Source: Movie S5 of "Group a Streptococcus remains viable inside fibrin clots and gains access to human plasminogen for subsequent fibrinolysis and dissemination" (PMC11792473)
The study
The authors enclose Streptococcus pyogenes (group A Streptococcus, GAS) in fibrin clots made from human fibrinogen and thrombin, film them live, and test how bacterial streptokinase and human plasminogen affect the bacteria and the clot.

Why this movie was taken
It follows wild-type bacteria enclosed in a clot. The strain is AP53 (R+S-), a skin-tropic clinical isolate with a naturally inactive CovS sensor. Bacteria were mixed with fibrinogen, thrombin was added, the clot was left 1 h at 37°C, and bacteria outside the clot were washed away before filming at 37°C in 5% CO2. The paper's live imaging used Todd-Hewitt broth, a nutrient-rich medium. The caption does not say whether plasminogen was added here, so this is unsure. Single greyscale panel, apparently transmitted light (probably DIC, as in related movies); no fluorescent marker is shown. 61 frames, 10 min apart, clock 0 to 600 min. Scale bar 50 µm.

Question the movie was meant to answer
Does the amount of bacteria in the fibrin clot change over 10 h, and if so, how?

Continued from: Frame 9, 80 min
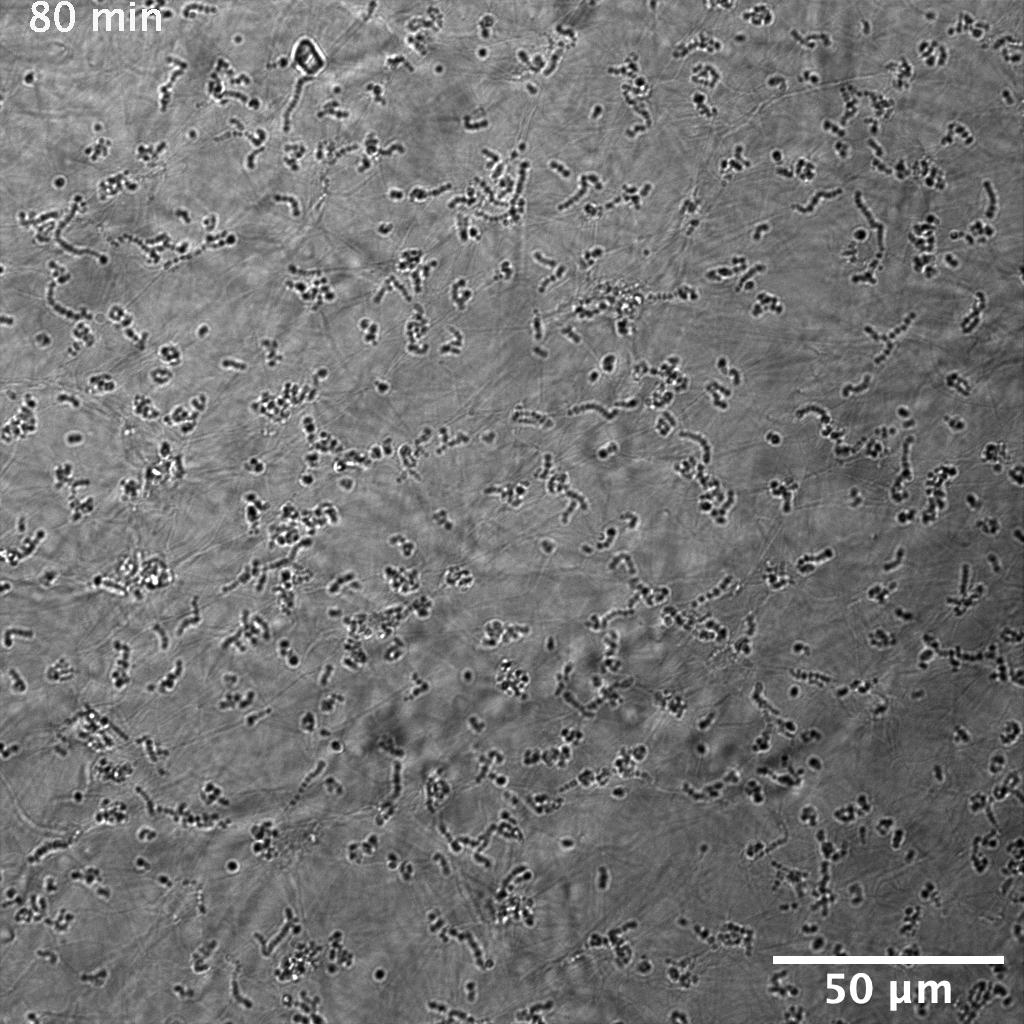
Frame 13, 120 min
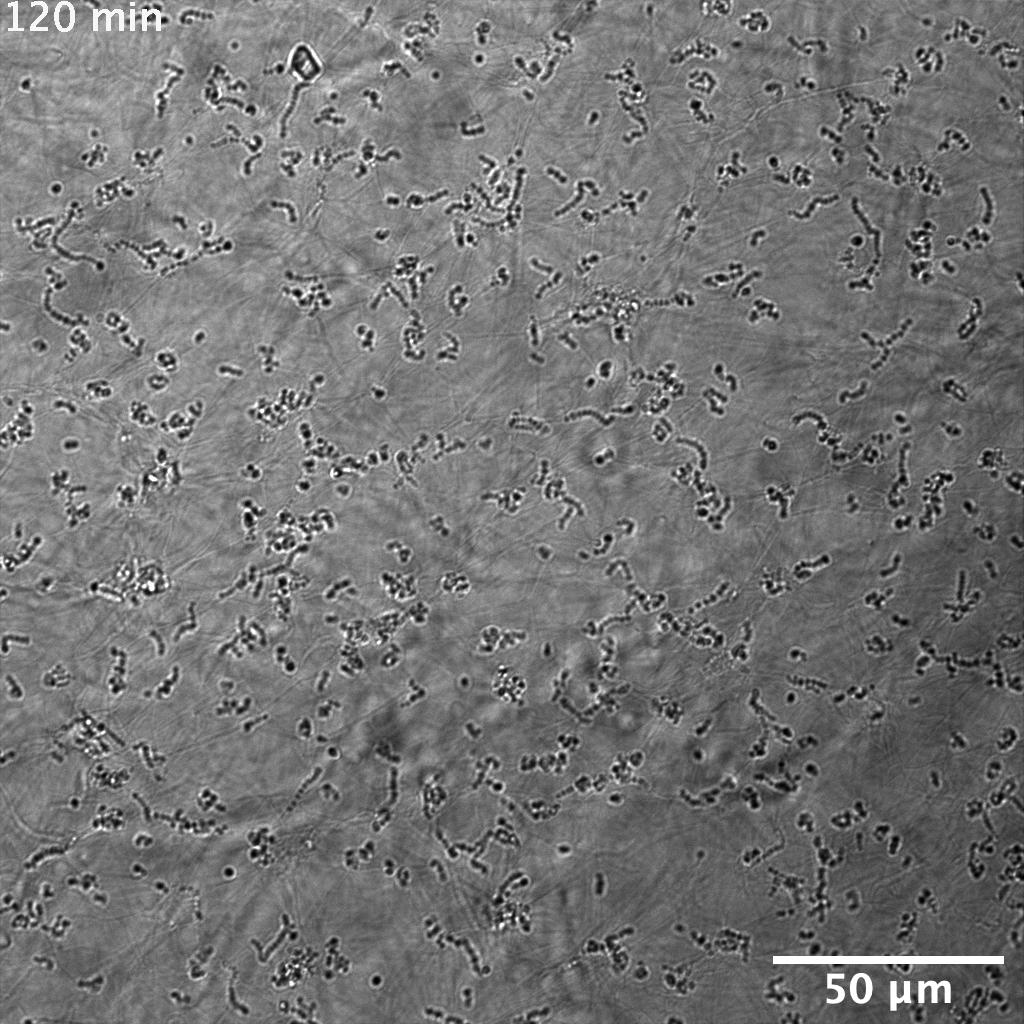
The bacteria still neither multiply nor escape, and the fibrin mesh stays intact through a full 40 minutes. That is about one doubling for streptococci growing well in rich broth, so chains should be near twice their length and single cocci should have become pairs. Instead, the branched chains, tight clumps and isolated cells match one to one across the interval, with the same bends and neighbours.

The mesh itself is unlikely to be starving them: small nutrients should cross a millimetre of hydrated fibrin gel in tens of minutes or less. After two hours of filming, my preference for a long lag should weaken; lasting arrest or poor viability now deserves similar weight. The cells keep sharp, dense outlines, so there is no obvious lysis, but an intact wall does not prove a cell is alive.

Fibres still cross the gaps and reach the clumps, so any plasmin activity remains too weak to open the clot visibly.

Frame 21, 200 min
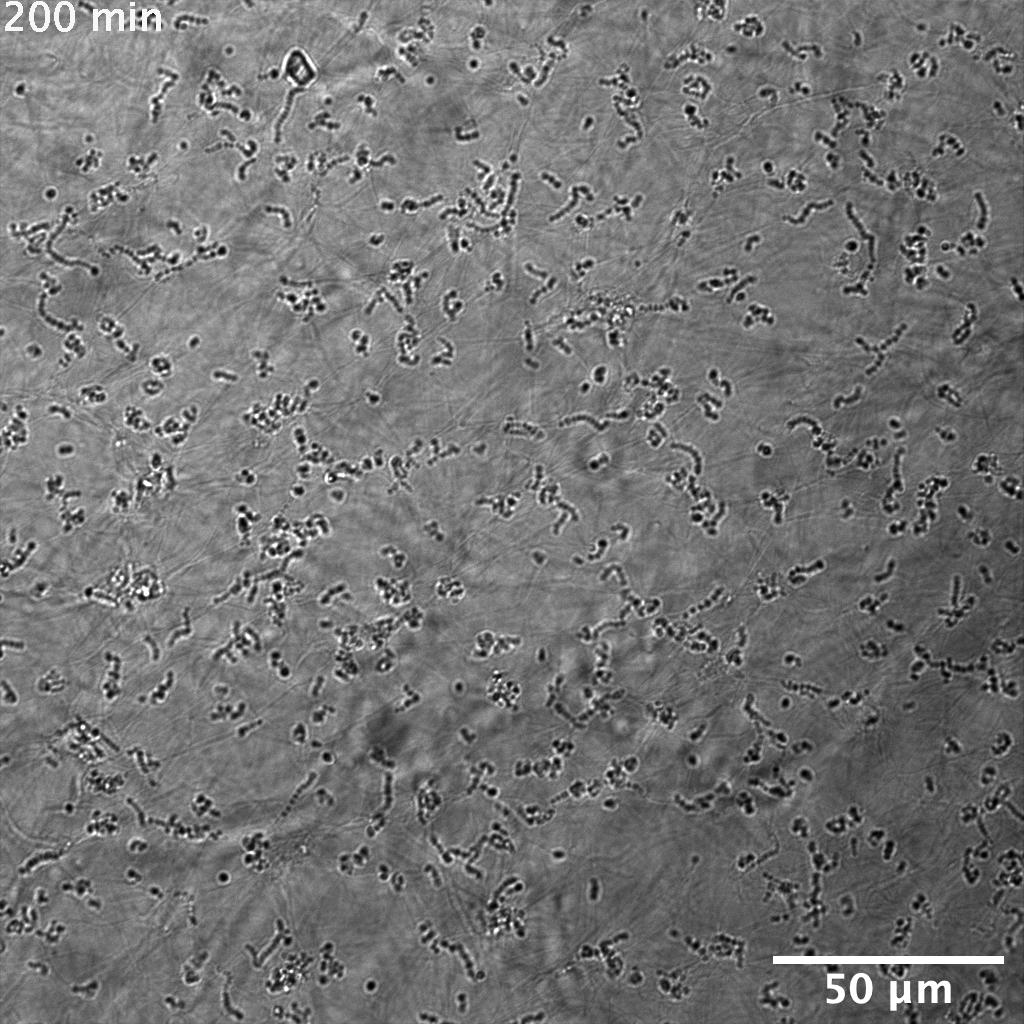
The bacteria still neither multiply nor leave, and the fibrin mesh stays intact over 80 minutes, so the amount of bacteria in the clot is effectively constant. At a 40-minute doubling time, each lone coccus would now be a group of about four, yet isolated cells and pairs stay as they were. Long chains keep their ends and bends, and clumps do not spread into neighbouring gaps beyond a small shared drift.

A simple lag is now less likely than lasting arrest or poor viability, although very slow growth remains possible. Physical confinement is a weak explanation: known from other work, fibrin gels are far softer than the turgor pressure that drives Gram-positive cell growth.

Fibres still run between clumps, giving no sign of accumulating plasmin activity. Absent plasminogen would explain this, but so would cells too inactive to secrete much streptokinase.

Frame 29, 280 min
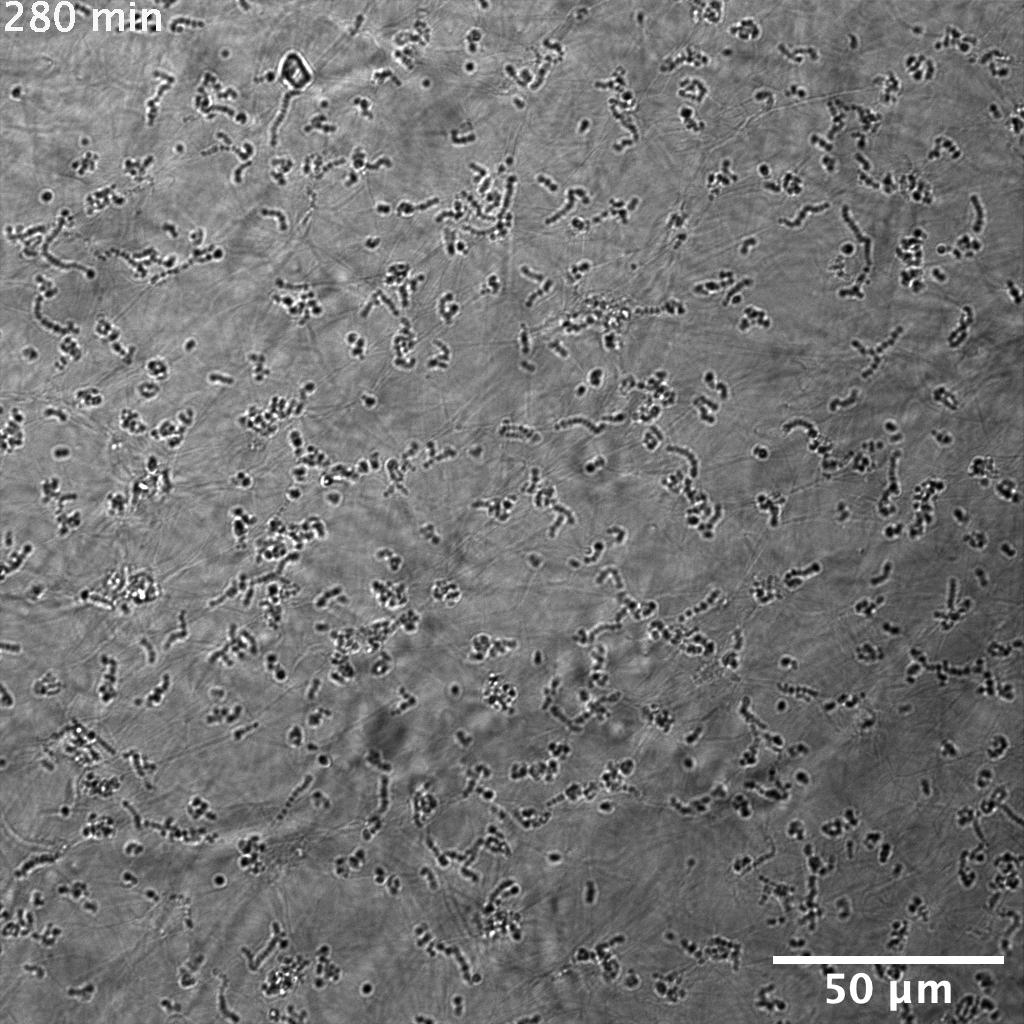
The bacteria are still neither multiplying nor leaving, and the fibrin mesh is intact after another 80 minutes, so the amount of bacteria in the clot remains constant. Branched chains, compact clumps and lone cocci match one to one throughout, with the same bends and neighbours apart from a slight shared drift.

This limits how fast they could be growing. Some 140 elongated chains and groups keep a typical length that is unchanged to within a few percent; even a 5% gain in 80 minutes would mean a doubling time of about 19 hours. That is close to standstill for streptococci in rich broth, so arrest or poor viability now looks more likely than lag. The cells also keep dense outlines, without obvious fading or fragmentation, so widespread autolysis is not visible; dead cells with intact walls would look the same.

Fibres still cross the gaps and reach the clumps. Any streptokinase made before or during filming has therefore not produced enough plasmin to open the clot. Absent or scarce plasminogen would explain this, and so would weak secretion by arrested cells; nothing here favours one over the other.

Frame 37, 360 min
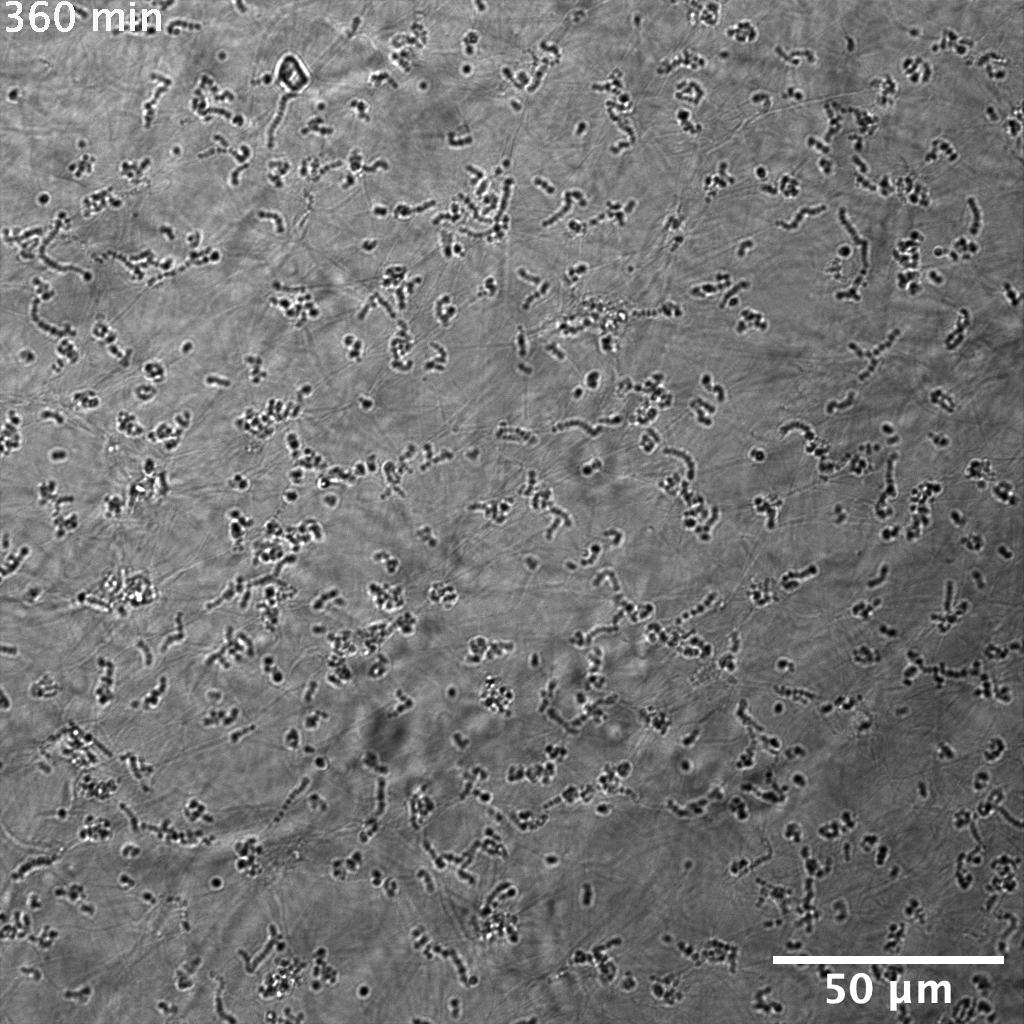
The system did not visibly change: the bacteria still neither multiply nor leave, and the fibrin mesh stays intact at six hours. The constant amount is not a hidden balance of division and loss. Lone cocci, pairs, branched chains and compact clumps match one to one across the 80 minutes, apart from a small shared drift, so visible turnover is close to zero.

The standstill is the same for isolated cocci and crowded clumps. Local crowding, with nutrient depletion or acid build-up inside clumps, therefore cannot be its main cause, because well-separated cells should then have grown. Light damage from filming is also a poor primary explanation, since growth was already absent in the first hour. A condition shared by all the cells, such as arrest or lost viability dating from clot preparation, fits better, but this is a guess.

Fibres still reach the clumps without opening around them, so the plasminogen question remains unresolved.

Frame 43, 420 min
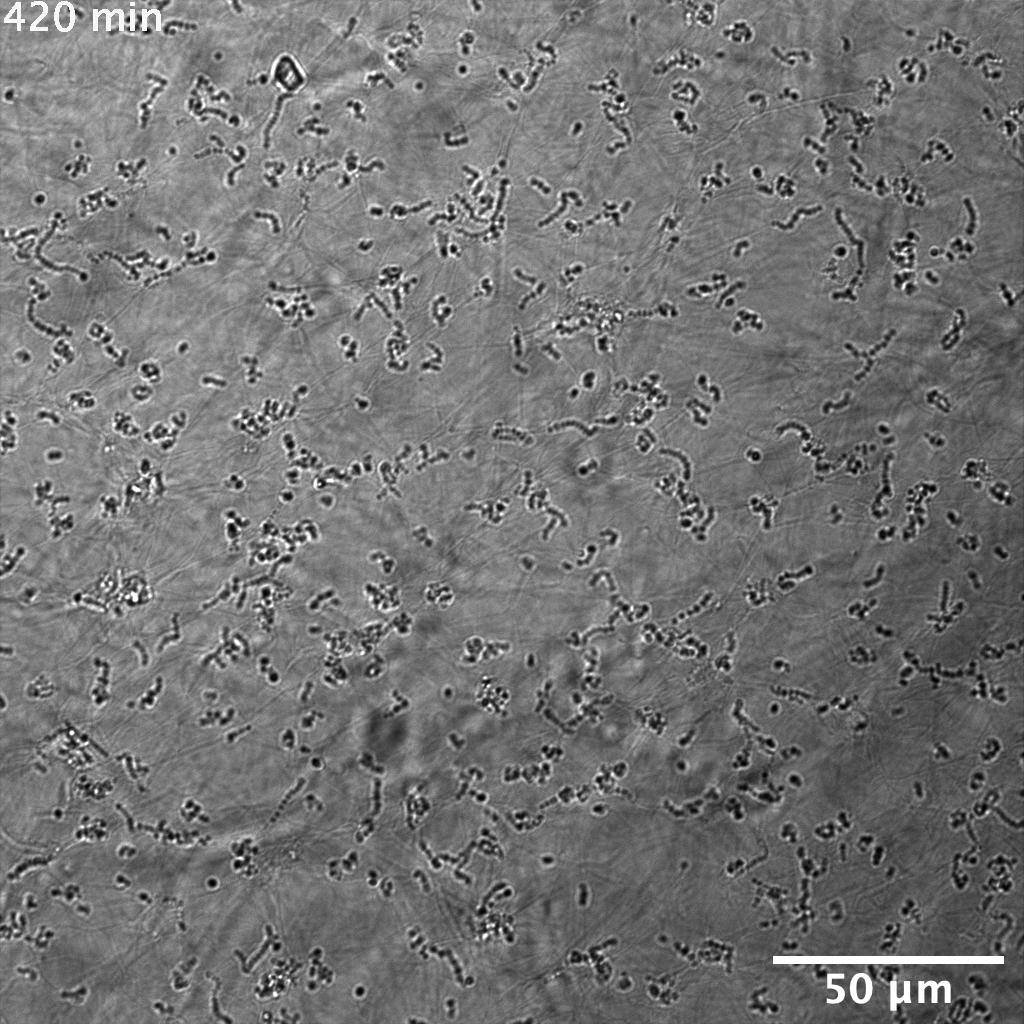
The bacteria remain arrested and held in an intact fibrin mesh, so the amount in the clot does not visibly change over this hour. Lone cocci, pairs, curved chains and compact clumps keep their forms and neighbours, apart from a small shared drift, and fibres still cross the gaps.

The uniformity is informative. At a 40-minute doubling time, any cell that had resumed division would nearly triple its descendants in an hour, so even a few growing survivors should stand out as expanding clusters. None does among the several hundred cells and groups in view, so the standstill is not a mixture of dead cells and a visible growing minority. Survivors outside this field or focal plane could be missed.

The fibrin surroundings might themselves favour arrest, but this is a guess: without unclotted bacteria in the same medium, the movie cannot separate that from damage or starvation during preparation.

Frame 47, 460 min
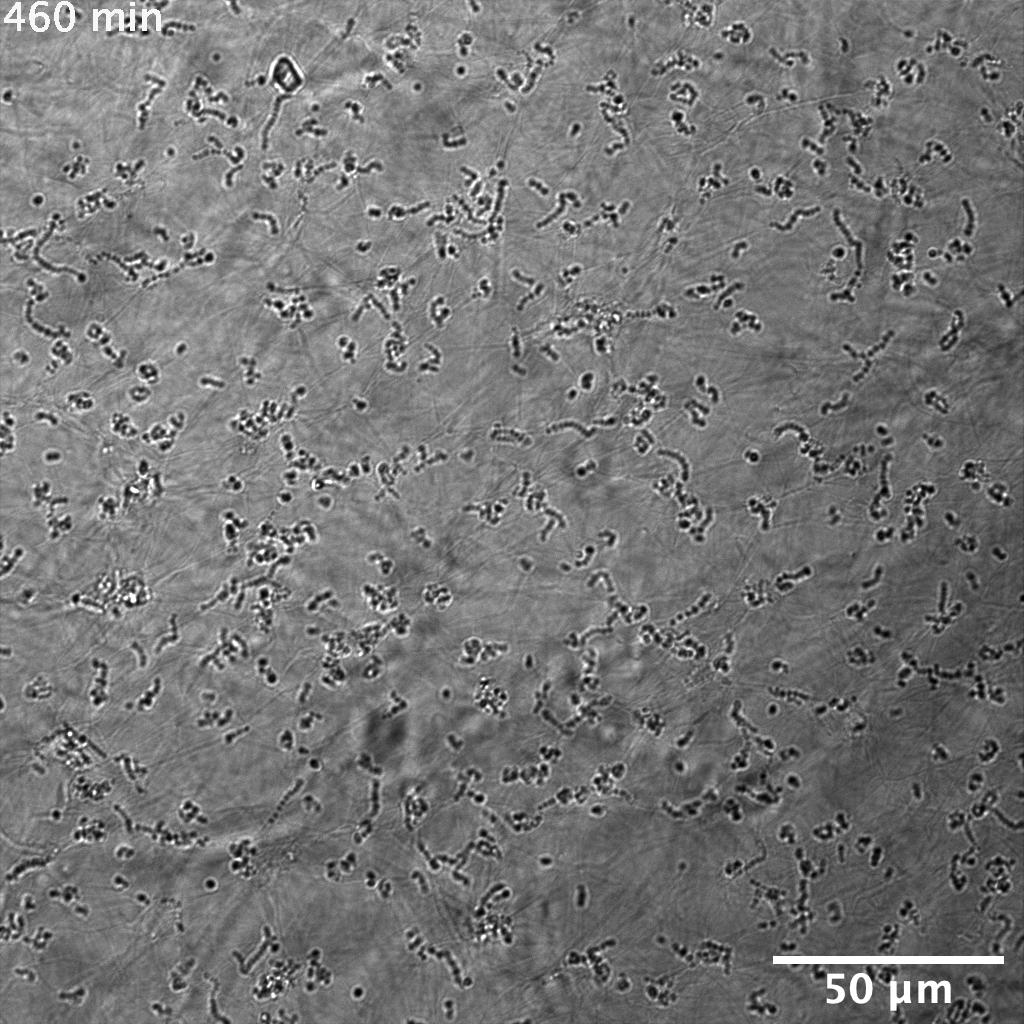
The bacteria remain arrested in an intact fibrin mesh, and their amount does not visibly change over these 40 minutes. Lone cocci, pairs, branched chains and compact clumps all keep their places, apart from a small shared drift.

The chains also do not break up. Known from other work, streptococci separate daughters by cutting the shared wall with hydrolases, so chains can shorten without any new growth. Here the links persist, so neither division nor visible separation is under way, which fits inactive cells but does not tell living arrest from death.

The fibres still crossing the gaps also argue against strong fibrin digestion by any secreted protease, not only plasmin. GAS can release the cysteine protease SpeB, but loss of CovS function usually lowers its output, so little SpeB is expected from AP53 even if its cells were active.

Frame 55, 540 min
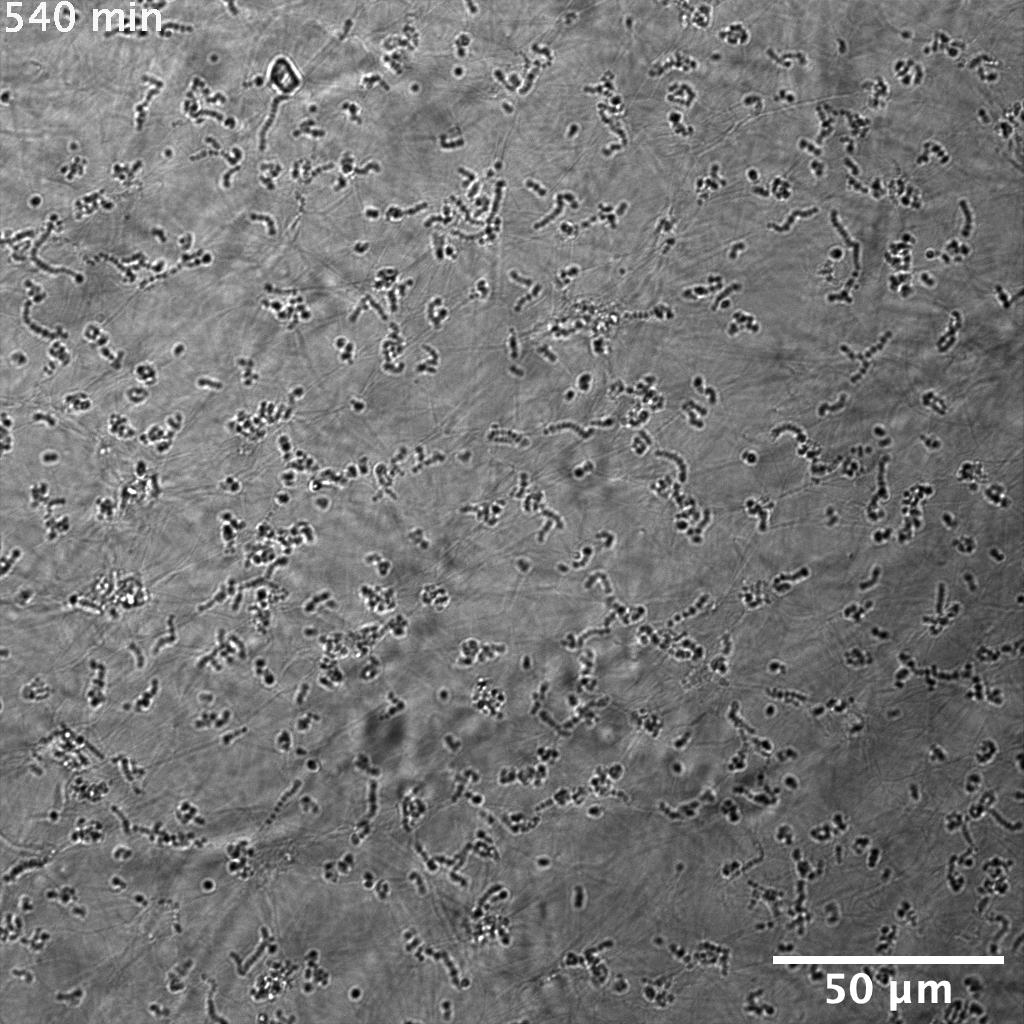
The bacteria remain arrested in an intact fibrin mesh, and their amount does not visibly change over these 80 minutes. Lone cocci, pairs, branched chains and clumps match one to one, including those in the crowded lower part of the clot, apart from a small shared drift.

Nine hours makes this a sensitive test for rare survivors: one coccus dividing every 40 minutes throughout would have left about ten thousand descendants, and even one that began three hours ago would be a cluster of some twenty. No such colony appears, and no new cells settle into the gaps, so there is also no sign of bacteria overgrowing the broth and reaching this plane. Arrest or death of essentially all visible cells fits; morphology cannot choose between them.

Fibres still span the gaps and reach the clumps, so retention continues without visible fibrinolysis, and whether plasminogen is present remains unresolved.

